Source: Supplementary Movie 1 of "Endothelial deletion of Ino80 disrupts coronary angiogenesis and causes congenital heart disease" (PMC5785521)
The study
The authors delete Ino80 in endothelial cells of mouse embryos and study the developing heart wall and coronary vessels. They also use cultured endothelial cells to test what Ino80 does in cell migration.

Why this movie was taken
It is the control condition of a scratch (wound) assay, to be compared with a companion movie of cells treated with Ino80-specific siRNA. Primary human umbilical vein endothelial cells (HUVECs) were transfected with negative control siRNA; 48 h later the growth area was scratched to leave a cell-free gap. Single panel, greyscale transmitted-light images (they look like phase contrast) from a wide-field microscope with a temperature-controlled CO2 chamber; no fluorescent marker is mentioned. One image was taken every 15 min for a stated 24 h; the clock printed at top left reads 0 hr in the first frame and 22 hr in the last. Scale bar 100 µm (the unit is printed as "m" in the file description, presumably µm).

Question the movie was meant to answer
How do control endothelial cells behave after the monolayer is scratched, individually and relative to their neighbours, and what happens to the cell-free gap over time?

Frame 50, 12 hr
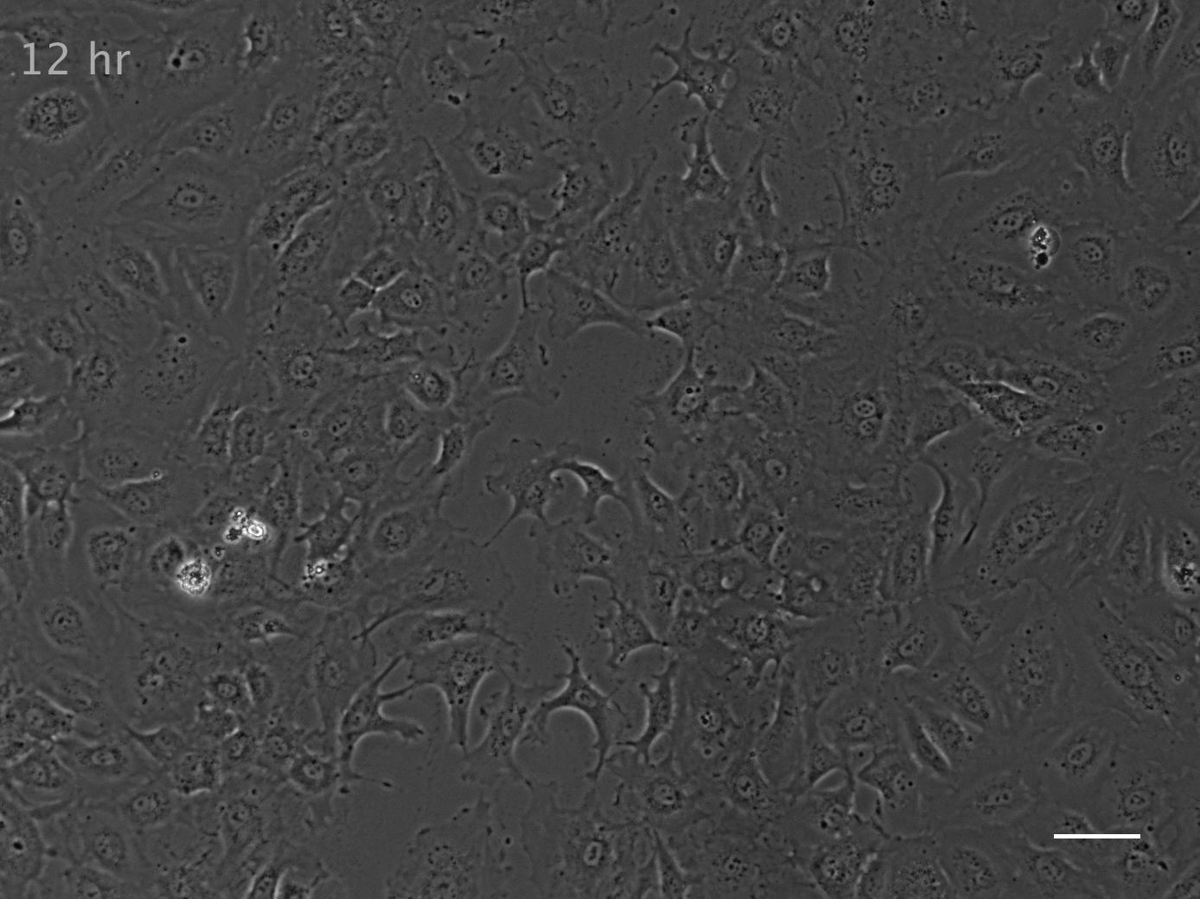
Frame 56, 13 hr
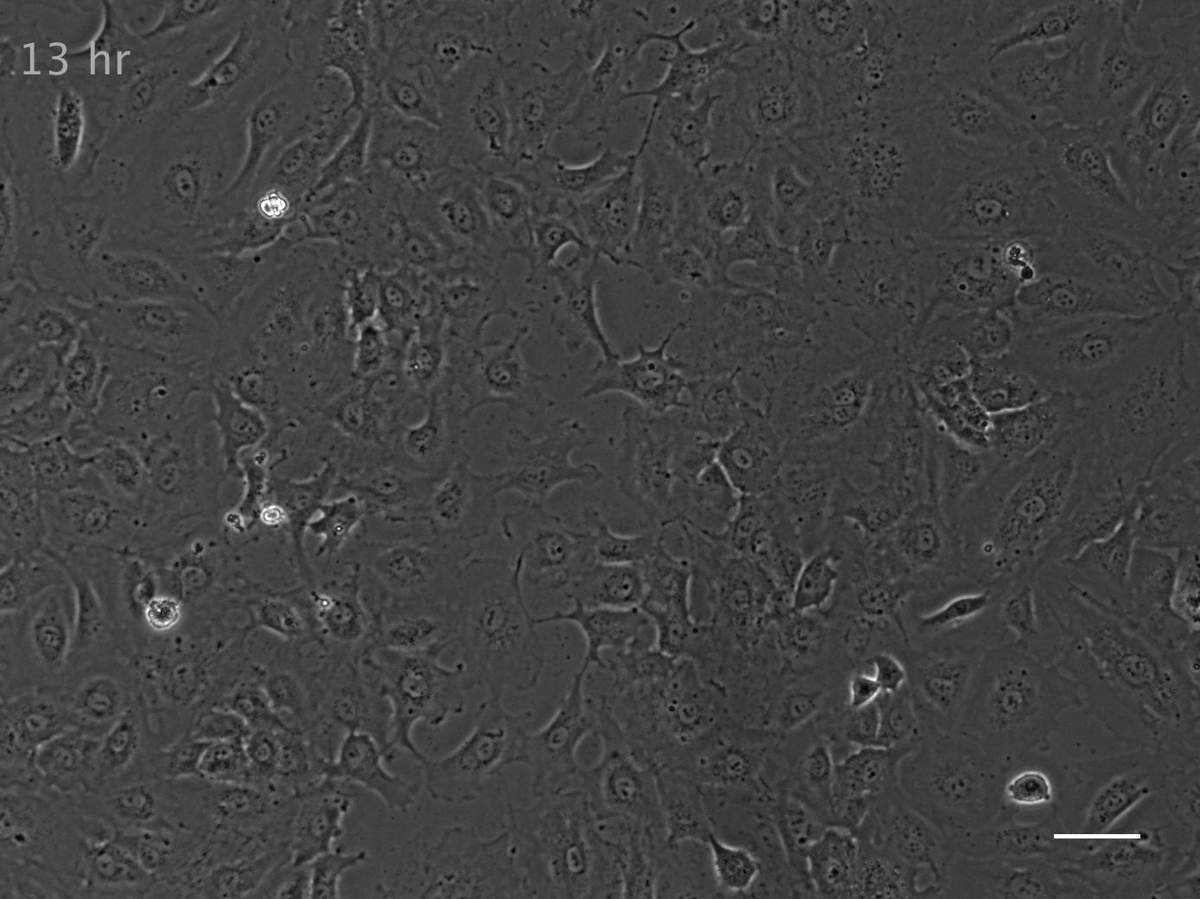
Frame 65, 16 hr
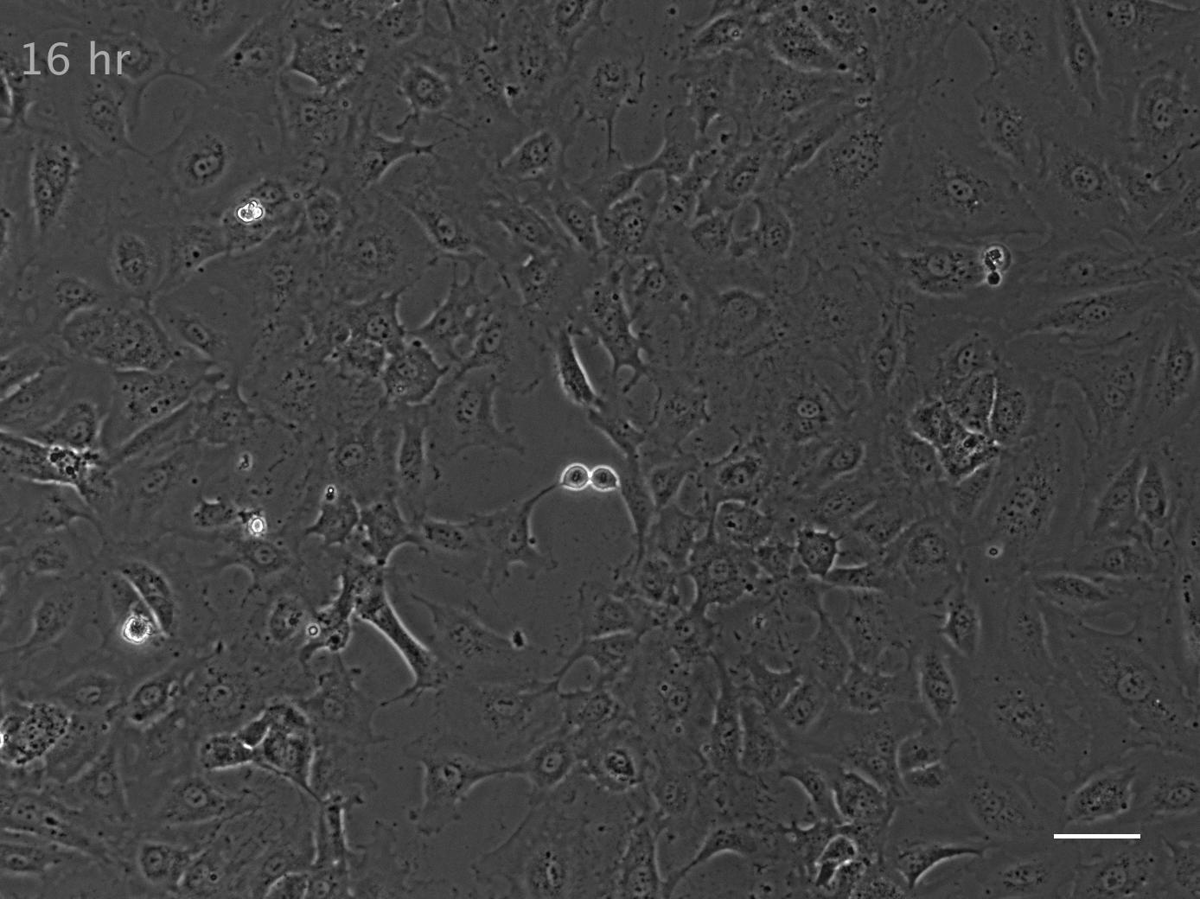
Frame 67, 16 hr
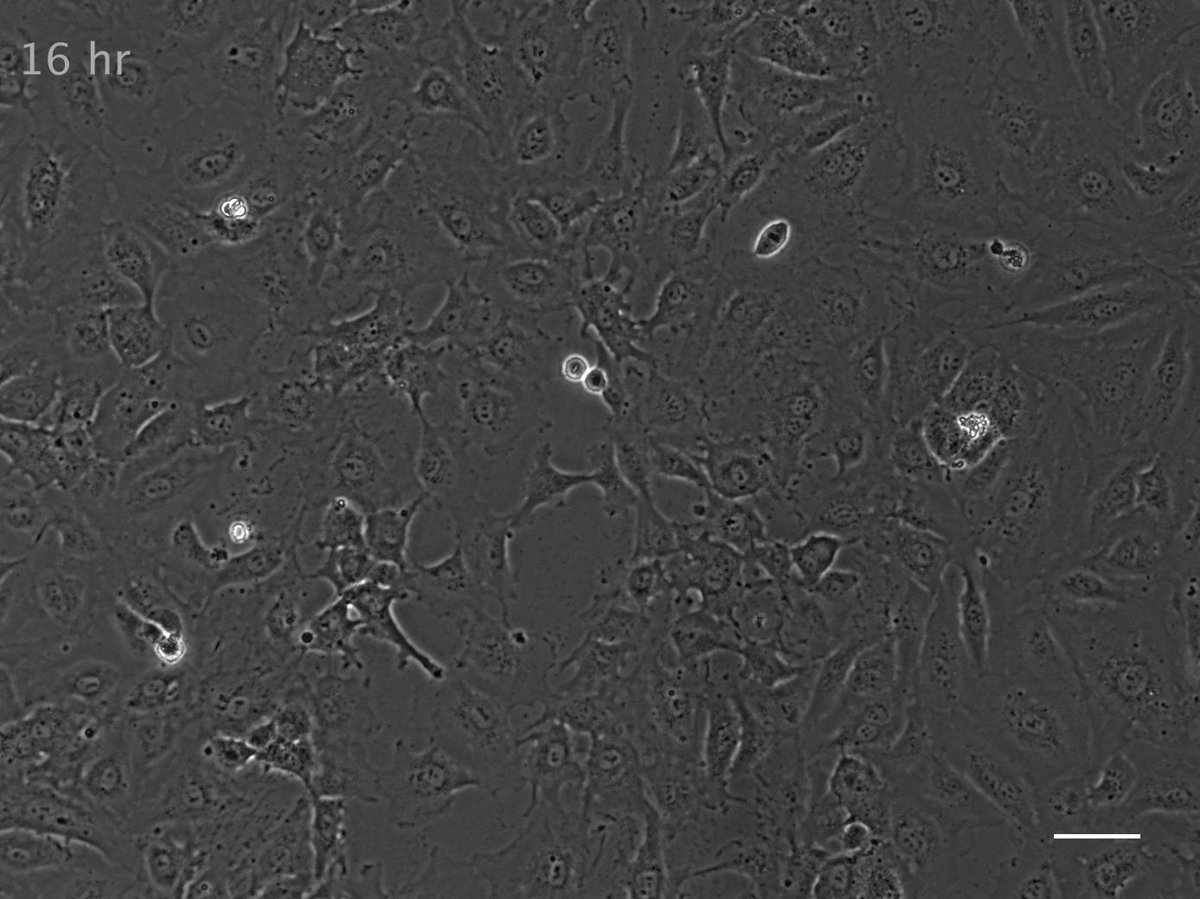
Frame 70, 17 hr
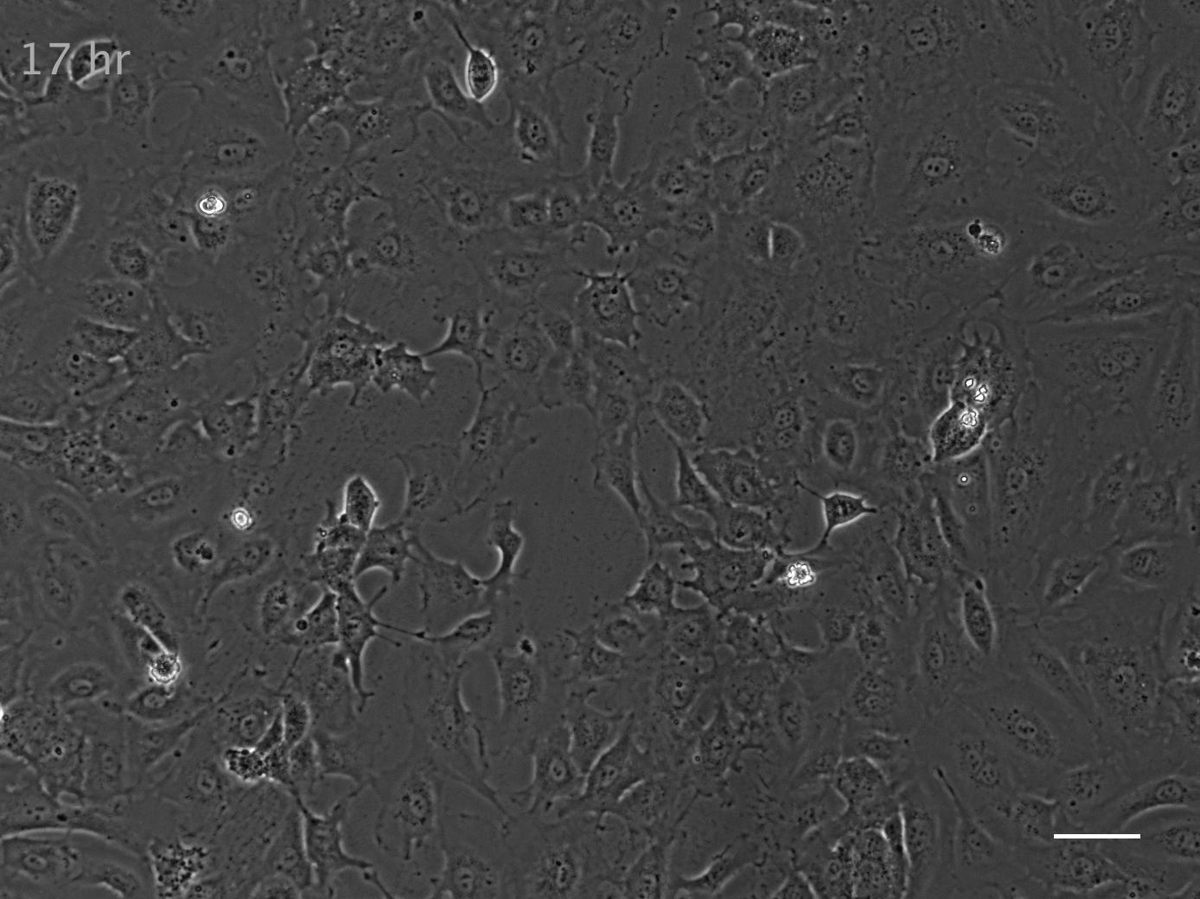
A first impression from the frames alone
Mitotic rounding of border cells repeatedly opens or re-opens bare substrate. Seen: in three separate episodes a spread border cell or leader becomes a bright sphere or teardrop, bare substrate is exposed around it, and its daughters lie flattened but drawn in. In frame 86 two flat cells have given way to a sphere and a teardrop and the bare space there is wide; by frame 87 both have divided or are dividing, and by 89 they have re-spread. Known: mitotic cells dismantle much of their integrin adhesion. Inference: in a sparse young junction, division has a short-term cost for coverage, so a scratch readout that treats proliferation only as a gain could mislead, including in the comparison with Ino80 knockdown.

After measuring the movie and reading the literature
Some dividing cells briefly uncover the wound floor
When blood-vessel lining cells round up to divide in a closing scratch, about half uncover a small patch of floor for under an hour, which is far too little to alter the wound-closure result.

Endothelial cells at a scratch edge are flat and thinly connected. A cell that divides must round up, so its footprint may be exposed for a while. The first reader saw three such episodes and suggested that division has a cost that could mislead a scratch assay. That inference failed its test, and a G2/M block or adhesion labels, needed for cause, cannot be had from these movies.

The basic event is real in some cells. Between frames 57 and 59 a spread cell draws in, leaves a bare arc and becomes a bright ovoid; by frame 60 it is two cells. At 78-79 a flat cell becomes a sphere and the largest opening of the movie, 8,166 um2, appears. At frames 84-87 two cells round and divide, but the bare space there was already widening. At frame 42 the leader rounds inside a gap that is already open, and nothing re-opens.

It is not the rule. Of 35 listed mitoses, 17 had a new bare patch nearby; bare area rose in 15, fell in 6 and was unchanged in 14. Against matched non-dividing cells the mean excess was 546 um2 (CI 269-878), but the median was 79, and without six showcased events the mean was 199 (CI 49-373). At the strictest threshold the median event ranked below most of its controls, although the mean excess held. At ten border events the excess was about 1,300 um2 and gone within about 45 min.

The Ino80 siRNA movie gives a mean excess of 1,001 um2 over 15 mitoses (CI 458-1,547). Its count of openings beside mitoses, however, does not exceed matched cells (21 against 14.4), whereas the control movie does (21 against 9.7).

At most 9% of newly opened area in control and 4% in the Ino80 movie lies near a mitosis. The rest is probably retraction by migrating cells. By my estimate the standing cost is 0.04% of the field, while the two movies differ by about 26% at frame 41, and I listed fewer mitoses in the slower one. Division cannot explain that difference.

The paper does not report this, though Fig. 5c outlines a residual pocket at 16 h near this one. The nearest endothelial result already says that nearly every mitotic cell leaks while mitosis supplies 1-2% of tracer. What remains is a modest measurement in a wound setting, and one pocket that outlasted its division, cause untested.

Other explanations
1. Retraction by non-dividing cells. For: at least 91% of newly opened area lies away from listed mitoses; the matched null shows many openings beside non-dividing cells too (9.7 and 14.4); the episode-2 pocket grows mostly after division. Against as sole cause: the matched mean excess remains, and the dividing cell moves first at 58 and 79. Main source of openings overall 0.95; of the mitosis-aligned mean rise 0.1.
2. A few striking cases drive the mean. For: median 79 um2, and the mean falls from 546 to 199 um2 without six showcased events. Against: 199 still excludes zero (CI 49-373). This is partly right; it limits the claim to some dividing cells.
3. Segmentation artefact. For: classifier trained on hand-chosen regions (training accuracy 0.957, no held-out set) and it under-calls old footprints; at the strictest threshold the median rank is poor in the control movie. Against: mitotic halo pushes towards covered; clear by eye in checks. 0.05.
4. Selection of mitoses near holes. For: three events were added by eye to the control list, and some mitoses are missed. Against: the other 32 came from bright-blob detection, 22 of them interior. 0.05.
5. Cell death. Against: contact sheets show two daughters in nearly all kept events. 0.02.
6. Pocket growth triggered by mitosis through lost tension. One case, no force data: undecided, 0.3.

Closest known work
Nearest: PMC9332325 (opened). Confluent arterial endothelium: about 100% of mitotic cells coincide with tracer-leak spots, yet mitosis accounts for only 1-2% of total tracer. Same: dividing endothelial cells open a local path but contribute a small share. Differs: confluent sheet, fixed tracer assay, no wound, no time course of bare floor.
PMC11744050 (opened): MDCK epithelium leaks around mitotic cells, notably in telophase. Differs: epithelium, small leaks, no wound.
PMC6122981 (opened): adhesion complexes are dismantled and cells retract before division. Supplies the likely cause; HeLa/U2OS, no wound border.
PMC4610218 (opened): endothelial mitotic rounding in zebrafish sprouts; no wound.
Abstracts only: PMC9106588, PMC10104879, PMC7614879.
Left as new: only the measured size and duration of floor exposure at dividing cells in a closing HUVEC scratch; none of the ten searches returned that measurement.

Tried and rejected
Local-standard-deviation threshold: rejected, it missed debris-strewn gap. Random-forest version returned no output, replaced by logistic regression. First robustness run returned no output, rerun in a check. Unmatched null for openings (eightfold enrichment): rejected as unfair; the matched null gives about twofold in control and no significant enrichment in the Ino80 movie. All three episodes as re-openings: rejected for episode 1. Mitosis as main source of re-opening: rejected. Relevance to the Ino80 comparison: rejected on size and sign.

